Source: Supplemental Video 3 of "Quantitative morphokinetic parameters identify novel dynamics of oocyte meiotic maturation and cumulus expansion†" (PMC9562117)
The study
The authors culture oocytes, either stripped of cumulus cells or as intact cumulus-oocyte complexes (COCs: an oocyte surrounded by a layer of cumulus cells), in a closed time-lapse incubator (EmbryoScope+). They measure the timing of oocyte maturation and the behaviour of the cumulus layer, and test how these measures respond to drugs.

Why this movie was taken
It belongs to the test with 4-methylumbelliferone (4MU), an inhibitor of hyaluronan synthesis. COCs are from 6-12-week-old CD1 females. Four panels, each one COC in a round microwell (about 250 µm across): control (water vehicle, top left), 0.1 mM (top right), 0.5 mM (bottom left) and 1 mM 4MU (bottom right). Transmitted light only, greyscale, with no fluorescent marker. Images were taken every 10 min during 16 h of culture at 37°C; each panel has a printed clock, from 0.1 h to 15.9 or 16.0 h. No scale bar is visible in the frames supplied.

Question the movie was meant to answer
How does the cumulus layer behave over time in culture, and does this differ between control and the three 4MU concentrations?

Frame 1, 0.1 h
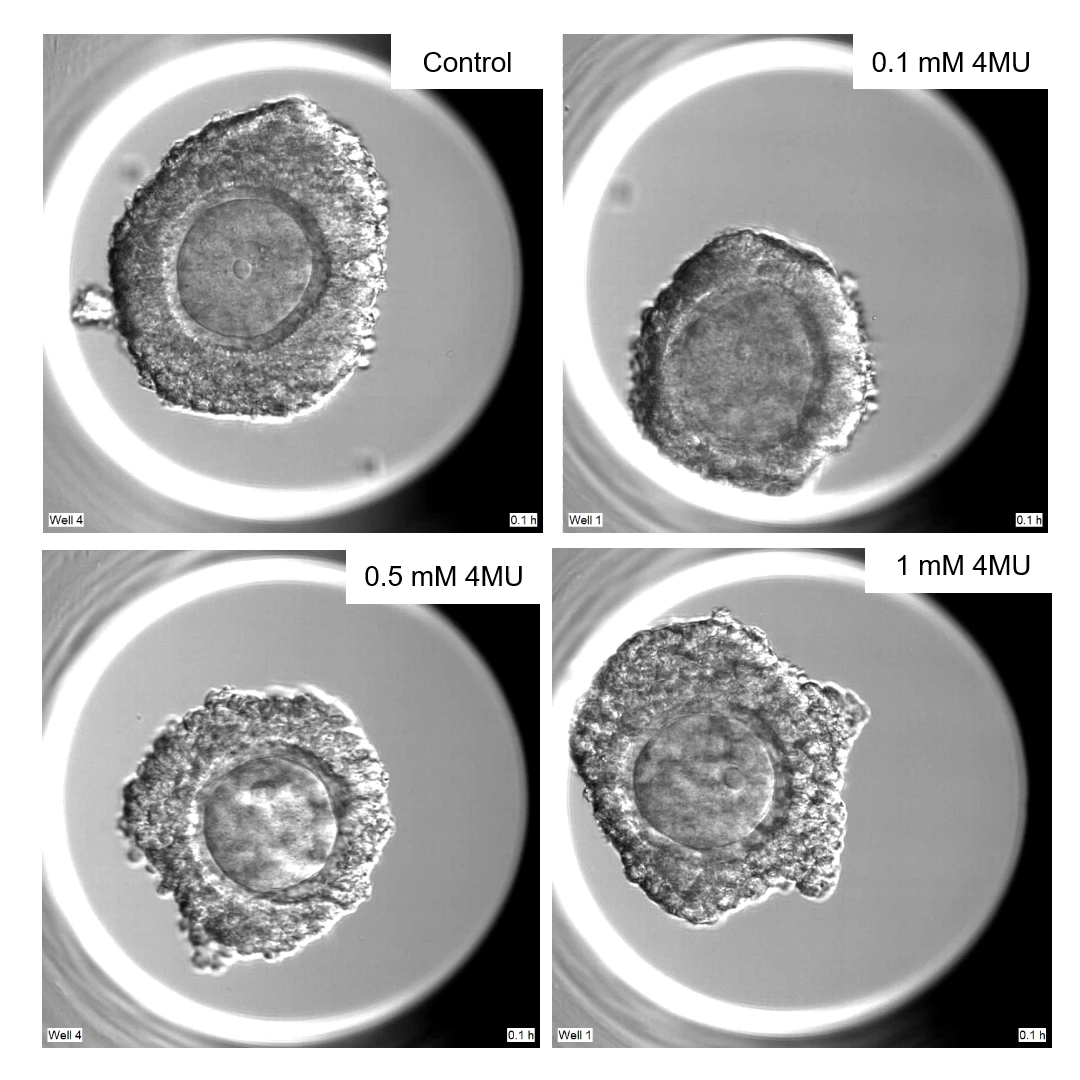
Each cumulus-oocyte complex is a large oocyte in its zona pellucida, wrapped in several layers of small somatic cumulus cells. From other work, cumulus cells reach through the zona with fine projections and, through gap junctions, supply metabolites and cGMP that help hold the oocyte in prophase I; release from the follicle lifts this brake. Given an FSH or EGF-like signal, cumulus cells also switch on hyaluronan synthase 2 and secrete hyaluronan, which proteins crosslink into a swelling gel that pushes the cells apart: cumulus expansion. 4MU depletes the UDP-glucuronic acid needed to build hyaluronan and can lower synthase expression, so the experiment asks whether the layer can still expand, and at what dose it fails.

At 0.1 h all four complexes are unexpanded: their cumulus cells are packed against one another and the zona, with no matrix-filled gaps opened between them. Control and 1 mM oocytes show a small round body, probably the nucleolus of an intact germinal vesicle, so meiosis has likely not resumed; it is faint at 0.1 mM and unclear at 0.5 mM. Cumulus thickness and outline already differ, with a thinner layer at 0.1 mM and a ragged one at 1 mM. This is probably natural or handling variation, so each complex is best judged against its own start.

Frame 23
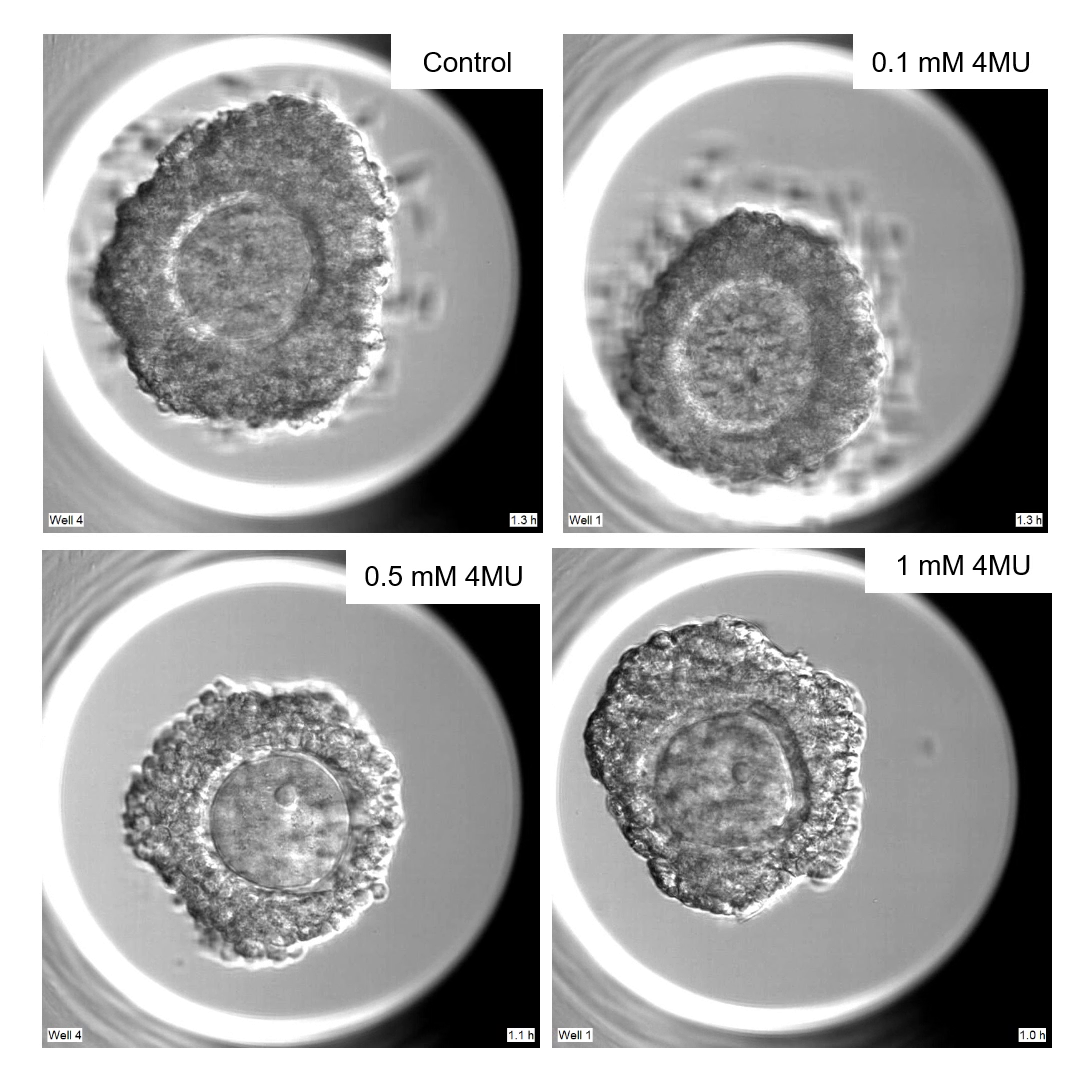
Cumulus cells in control and 0.1 mM 4MU are probably leaving the base of the complex and spreading over the well floor: blurred, partly elongated bodies, out of the focal plane, appear around both by about 0.8-1.0 h and reach further out by 1.3 h. Loose cells settling there could look similar. Neither 0.5 nor 1 mM shows such a halo by 1.0-1.1 h, a gap too large for the clock offset to explain. 4MU may weaken attachment or motility by depleting pericellular hyaluronan, or by off-target effects; one complex per dose cannot tell.

This is not matrix expansion, since all four main masses remain tightly packed. At 1 mM the cumulus cells draw in their protruding flap and smooth the outline, probably by adhesion and contraction. The control does the same with the clump on its side, which merges into the main mass by about 1 h, so this rounding up does not depend on 4MU.

A nucleolus-like body, now clear at 0.5 mM and persisting at 1 mM, suggests both oocytes remain at prophase I. It is no longer distinguishable in control or 0.1 mM, but poorer oocyte focus prevents calling germinal vesicle breakdown. The 0.1 mM layer now looks thicker, so its initial thinness was probably partly focus or orientation.

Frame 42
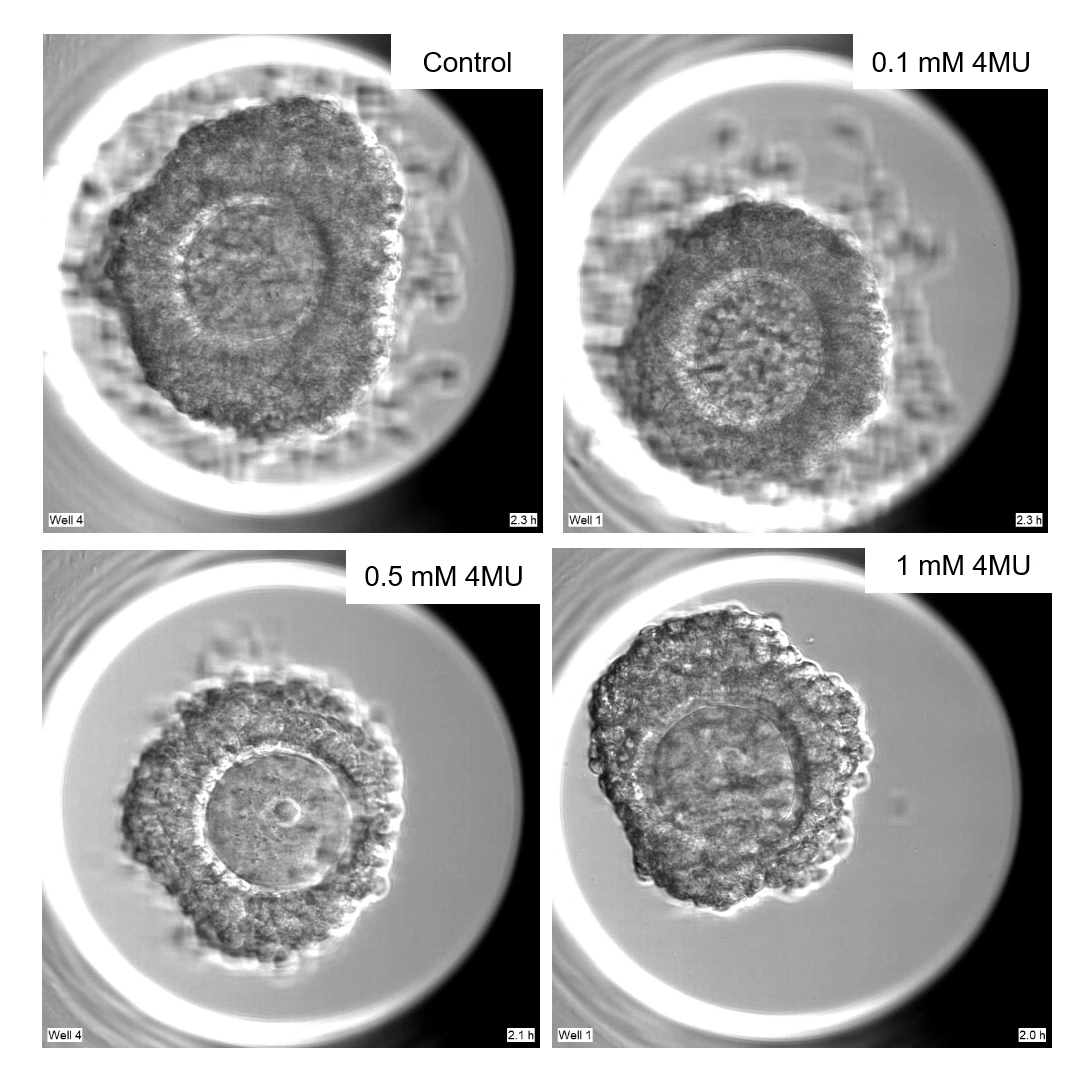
Cumulus cells keep crawling out over the well floor in control and 0.1 mM 4MU. The scattered out-of-focus bodies have become a nearly continuous, partly interlinked fringe that nears the wall in places. Such steady outward advance favours migration over settling of loose cells. The 0.5 mM complex now starts too, with a few blurred cells beyond its upper edge by about 1.8 h, roughly an hour behind the lower doses, while 1 mM shows no clear outgrowth by 2.0 h. The order fits a dose effect on attachment or motility. However, untreated complexes filmed in the same study release their first floor cells anywhere from about 1 h to later than 4 h, so chance differences between single complexes could also produce it.

Hyaluronan-driven expansion is still not evident: all four main masses stay dense and little changed in size. The 0.5 and 1 mM complexes round up slightly as their lobes draw in, so cell-cell cohesion persists there.

The 0.5 mM oocyte keeps a sharp nucleolus-like body, so it probably remains at prophase I at 2.1 h; at 1 mM the body is fainter but still discernible. Control and 0.1 mM remain unreadable.

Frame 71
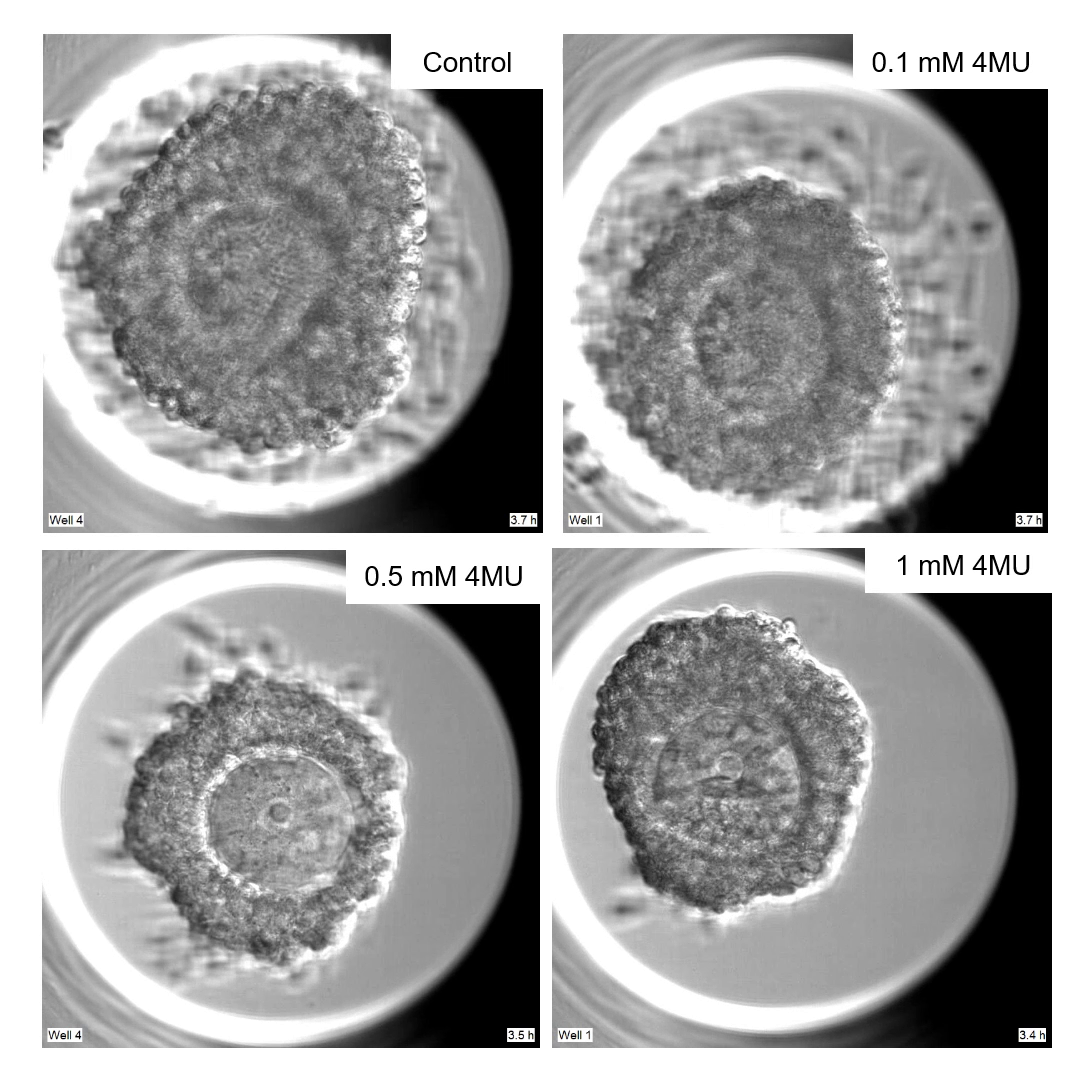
Cumulus cells in the control and 0.1 mM complexes are probably beginning hyaluronan-driven expansion. Both main masses now enlarge gradually, clearest from about 3 h, and control rim cells stand out as separate rounded bodies. From other work, hyaluronan synthase 2 and the crosslinking proteins are induced within the first few hours, so this timing fits. No wide gaps have opened, however, and flattening or a focus shift could add to the apparent growth. The oocytes blur beneath thicker or shifted cumulus. Cells on the 0.1 mM floor reach the far wall, and in both wells a few dark bodies appear beyond the rim, perhaps having climbed out.

The 0.5 and 1 mM masses hardly enlarge. Outgrowth at 0.5 mM continues as short radial streaks. At 1 mM a first cell slips out at the lower edge by about 2.2-2.4 h, soon after the 0.5 mM start, and only a few have followed. Outgrowth at this dose is therefore sparse rather than blocked. Both oocytes still show a nucleolus-like body at 3.4-3.5 h, so they probably remain at prophase I; without readable controls, this cannot be attributed to 4MU.

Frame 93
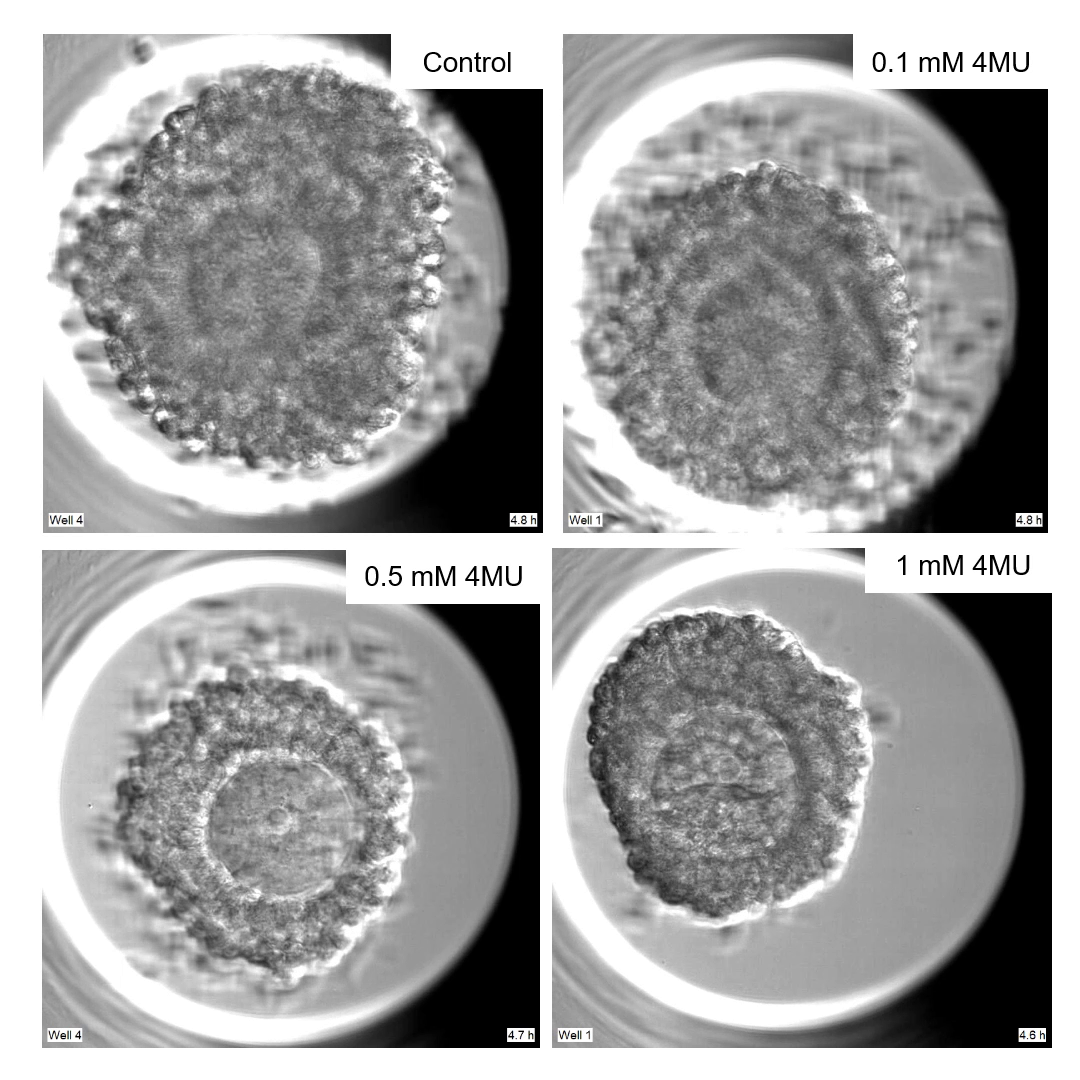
Hyaluronan-driven expansion is now the best explanation for the control complex. Its cumulus mass widens steadily, by roughly 6-8%, and its rim loosens into rounded cells and small clumps with notches between them. Flattening alone would not readily separate cells this way. The loosening is clearest at the rim, as in other work where expansion starts in the outer cells and moves inward; the interior still looks crowded. The 0.1 mM complex follows a similar course, its edge becoming cobbled, so this dose probably leaves enough hyaluronan synthesis for expansion to begin.

At 0.5 mM the mass grows less, but its cells become individually distinct, and floor outgrowth now spreads around more of the edge. This suggests late or weak loosening rather than a complete block. The 1 mM mass stays compact and scarcely larger, with only a few cells emerging, now on a second side.

The 0.5 and 1 mM oocytes retain a fainter nucleolus-like body, so both probably remain at prophase I; control and 0.1 mM are still unreadable.

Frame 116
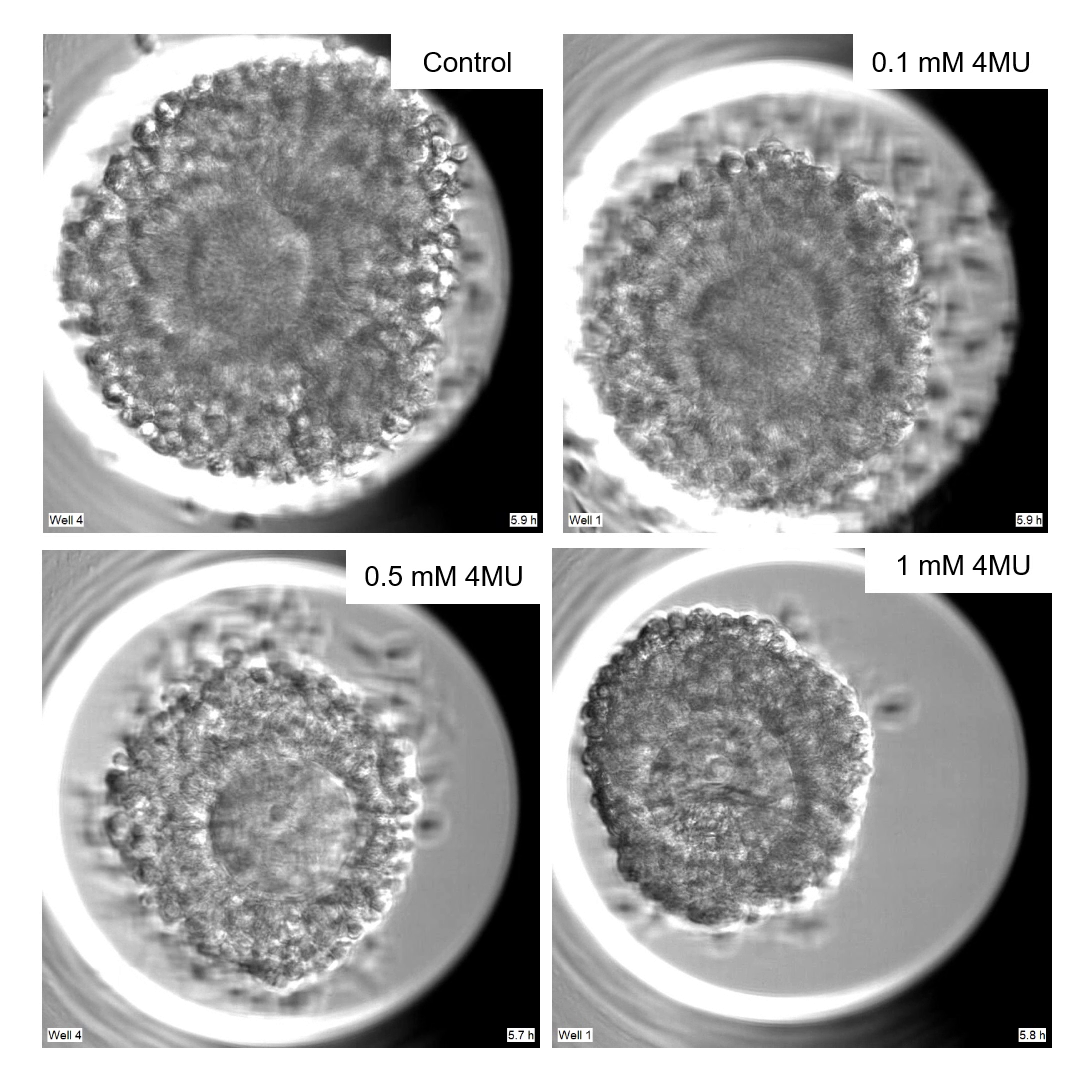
Hyaluronan-driven expansion in the control is probably spreading inward. Rounded cells now stand apart in a band two or three deep, especially along the lower rim, where a single loosened row was clear before. The mass also fills out its flatter sides and covers some of the outgrown floor cells. Around the blurred oocyte, inner cumulus takes on a radial grain, as if cells still anchored at the zona are being stretched outward as matrix accumulates. The 0.1 mM complex shows similar rim loosening and radial grain, so this dose still spares early expansion.

The 0.5 mM cumulus now loosens visibly too, with rounded, separable cells through much of the layer and its edge pushed outward by about 7%. It trails this control, but the study's untreated complexes differ from one another by at least as much at this time, so the lag may be ordinary variation. The 1 mM mass stays dense and nearly unchanged, although a few cells crawl farther out, so limited motility persists without clear expansion.

Both higher-dose oocytes keep a faint nucleolus-like body. Intact prophase I remains likely, but a vacuole could look similar.

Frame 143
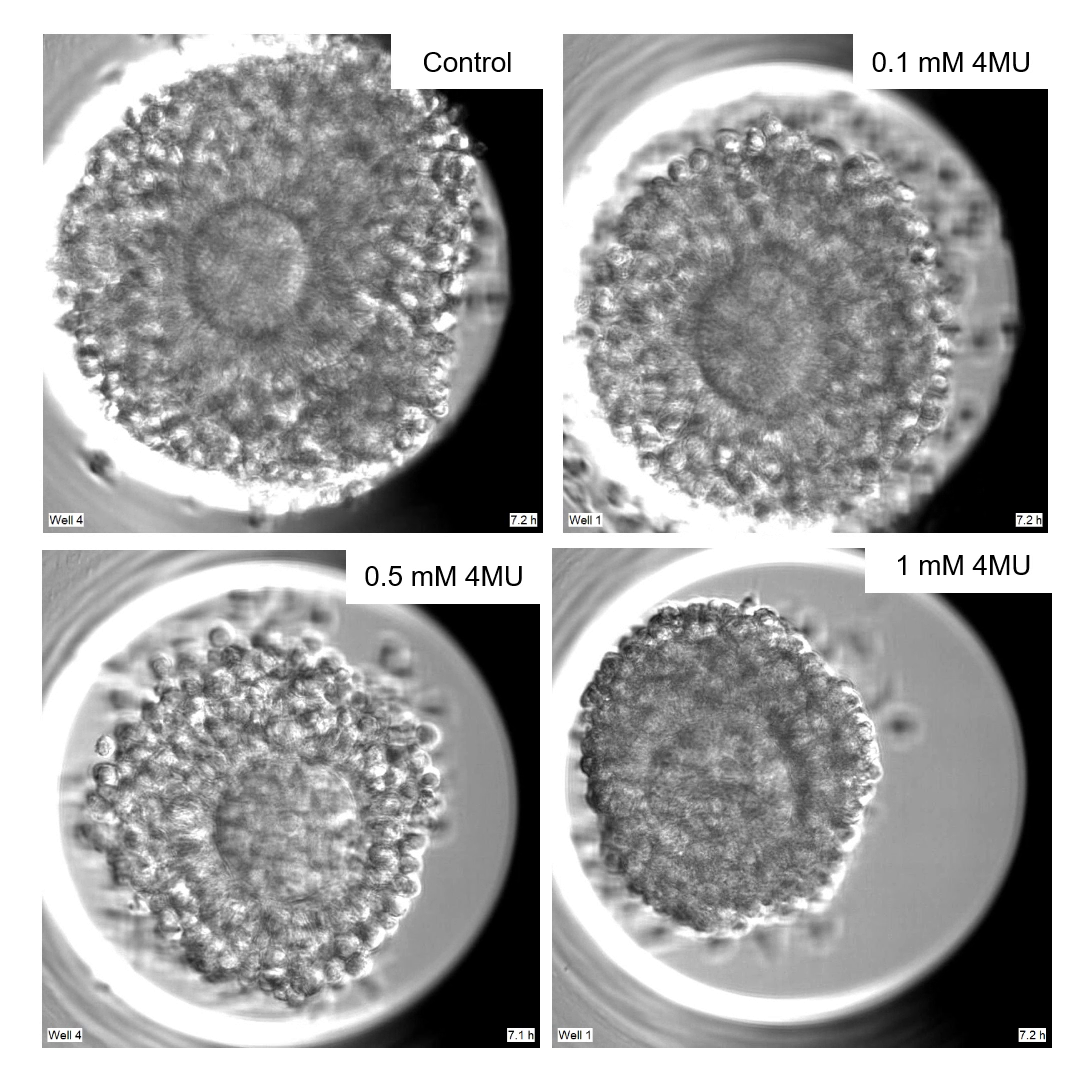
The 0.5 mM complex now undergoes clear expansion: rounded cumulus cells separate through most of its layer, its edge moves outward all round by roughly a tenth of its width, and cells near the zona take on a radial grain. This dose therefore does not prevent expansion. It may slow it, if less hyaluronan is made per hour, but the complex has now widened by about a third, in the middle of the range of the study's untreated complexes, so natural variation explains its later start equally well.

Control and 0.1 mM complexes keep expanding more gradually, with loosened cells reaching deeper and the 0.1 mM mass covering more of its outgrown floor cells. The control now presses close to much of the well wall, so confinement may hide further growth and narrow its difference from 0.5 mM.

At 1 mM the cells leaving the complex become more numerous: from about 6.5 h blurred bodies fringe much of its edge. Floor outgrowth thus runs well ahead of expansion, because the mass itself remains cohesive and widens by only about 4%, with rounded cells beginning to show along its rim.

The nucleolus-like body persists at 1 mM to 7.2 h, so that oocyte may still be at prophase I. At 0.5 mM it fades after about 6.4 h beneath loosening cumulus; germinal vesicle breakdown is possible there but cannot be separated from blur.

